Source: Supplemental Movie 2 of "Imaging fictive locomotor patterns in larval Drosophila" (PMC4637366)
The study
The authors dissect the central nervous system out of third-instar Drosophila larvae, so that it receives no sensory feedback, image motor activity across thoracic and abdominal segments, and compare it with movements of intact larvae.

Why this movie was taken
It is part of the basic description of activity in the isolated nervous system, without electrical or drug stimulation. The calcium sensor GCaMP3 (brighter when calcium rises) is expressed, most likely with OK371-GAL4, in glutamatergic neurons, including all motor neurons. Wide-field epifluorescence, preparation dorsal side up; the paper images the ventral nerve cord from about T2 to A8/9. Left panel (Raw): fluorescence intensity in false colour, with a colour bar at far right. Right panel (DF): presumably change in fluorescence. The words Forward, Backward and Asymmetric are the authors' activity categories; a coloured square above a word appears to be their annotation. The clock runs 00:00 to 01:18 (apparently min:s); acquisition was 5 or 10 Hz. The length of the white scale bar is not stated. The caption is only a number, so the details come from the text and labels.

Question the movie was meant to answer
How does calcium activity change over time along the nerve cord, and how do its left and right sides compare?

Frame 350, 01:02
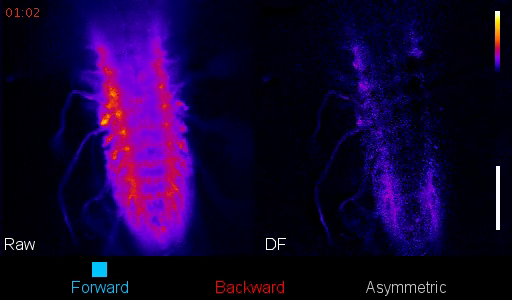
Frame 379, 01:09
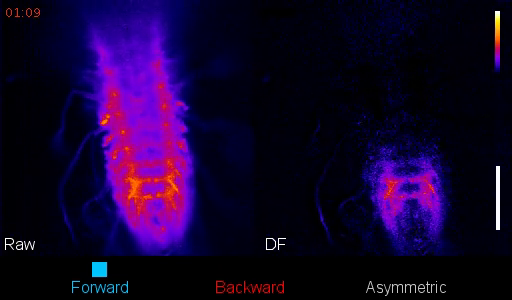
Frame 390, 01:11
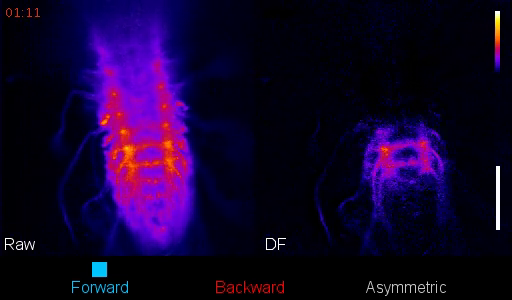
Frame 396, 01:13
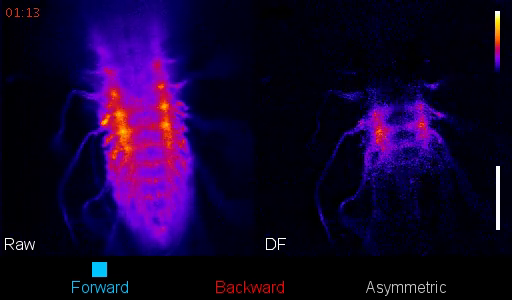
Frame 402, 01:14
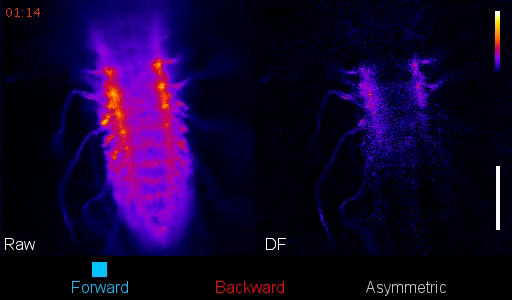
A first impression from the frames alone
Last calcium spots after forward waves sit between the sites used in asymmetric bouts. As these forward waves fade (about 01:00 to 01:07 and 01:16 to 01:17), calcium breaks into compact spots. They appear roughly half a segment anterior to the nearest bout hot spots (compare frames 119, 212, 231), and on the left slightly more lateral. The offset looks similar on both sides and in both waves, while the nerve roots have not moved. The most anterior left spot is still visible at 01:07. The notes treat these spots only as the wave decaying in place. Probably they are a different neuron set or compartment: motor neuron somata with slow clearance, or a separate motor or interneuron pool used at the end of forward waves.

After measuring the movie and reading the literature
Late calcium spots after forward waves sit elsewhere
When a forward wave of activity fades at the front of an isolated fly-larva nerve cord, the last calcium glow is often in small spots about a third to two-thirds of a segment ahead of the spots that light up during one-sided activity, possibly because cell bodies stay calcium-filled longer, though which cells these are was not tested.

What this movie cannot show comes first: which cells the late spots belong to. There is no marker and the light is wide-field.

What is seen is firm. One-sided bouts light a chain of hot spots, one per segment, where the authors measured: the point at which motor axons gather (Fig. 2). After the two later forward waves the last glow is elsewhere. In 8 of 8 spot-by-wave measurements it lies 0.27-0.65 of a segment anterior to the next bout site and 6-7 pixels more lateral, on both sides. Roots and resting cell bodies move 0.02 pixel or less, a simulated half-pixel shift gives far too little signal, and three baselines give the same spots.

In a second cord (Movie S1), 25 of 29 spots over five wave endings are also offset, while 4 nearly coincide with a known site, and in 3 of 5 windows a usual left site is still bright. So the offset repeats, but not everywhere.

The pattern is not special to forward waves. Three of four sites already stand out late in the first left bout, before the authors' Forward label starts, and one rises throughout that bout. They do not stand out clearly after the second backward wave. A neuron pool reserved for wave ends is therefore not supported.

The likeliest cause is that lateral cell bodies clear calcium more slowly. Late sites decay more slowly than the next posterior bout site in 14 of 16 pairs here and 12 of 16 in S1. On the left they join a lateral row that reaches a structure resembling a cell body. Roots beside them darken early. In Movie S4, six cell bodies outlast seven neurite or root regions by median (22 and 24 against 18 and 18 file frames), but the ranges overlap and those cells are medial.

Some measurements disagree. The foremost bout sites persist as long as their late neighbours, the right lateral row is hardly slow further back, and after one wave the foremost left site holds a near-plateau for about 7 s before a sharp fall. Ongoing activity at the front of the cord is a serious rival, seen in one interval. The paper's own T3 traces show extra humps between or after forward waves (Figs 3E, 6A).

The paper does not report the offset. Light-sheet work found 22% of cord cells peaking after forward waves. What remains new is a modest positional detail in two cords. A soma-marked line imaged confocally would settle it.

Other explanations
1. Distinct anterior neurons, or ongoing activity of the foremost segments, after a forward wave: about 33%. For: plateau, bump and sharp fall; foremost bout sites also persist. Against: one interval in one cord; no such plateau in wave 3; fast root decay argues against sustained motor output in the roots measured; late sites also rise in bouts, so a pool reserved for wave ends is not supported.
2. Later arrival of the wave at more anterior points: about 12%. For: foremost sites peak last (L64 at 410, R53 at 409 in wave 3). Against: L85 and R77 peak within 1-5 frames of neighbouring bout sites, decay more slowly and are displaced laterally.
3. Registration, focus or DF baseline artefact: about 4%. Lateral drift and baseline choice excluded; a brief focus change cannot be fully excluded.
4. Wave decaying in place at the bout sites: about 1% as the full account; positions and contrast contradict it.

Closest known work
PMC4918770 (opened by passages), nearest: light-sheet imaging of the isolated larval CNS; 22% of 100 annotated VNC cells peaked after the end of forward-wave propagation, and thoracic regions had their own timing. Same: cells peaking after a forward wave. Left as new: within-segment offset between wave-end spots and asymmetric-bout spots in an OK371 recording.
PMC4637366 (source, opened): waves and asymmetric bouts, one ROI per hemisegment; T3 humps plotted.
PMC9018013 (opened by passages): muscarinic control of asymmetric activity; no offset spots in returned passages.
PMC4559423 (abstract only): inhibitory premotor interneurons active late in the cycle; different class.
Slower calcium clearance in large than thin compartments is established knowledge; searches gave no direct larval motor neuron paper.

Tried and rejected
Drift and shift simulation: too small. DF baseline: spots survive. 'Only at forward-wave ends': rejected, 3 of 4 sites show contrast late in the first left bout, before the Forward label. 'Silent in bouts': rejected. 'Lateral shift on the left only': rejected, both sides; but the foremost left S1 spot is offset anteriorly with almost no lateral shift (0.7-2.7 px). 'Uniformly slower than all bout sites': rejected, L49 and R44 persist as long. 'Sustained root output': not supported. Clear soma/neurite separation in S4: medians differ, ranges overlap. First colour decoding with a textbook table was replaced. S1 spots were picked by eye from peak lists, and its windows 3-5 still hold wave signal on the left.

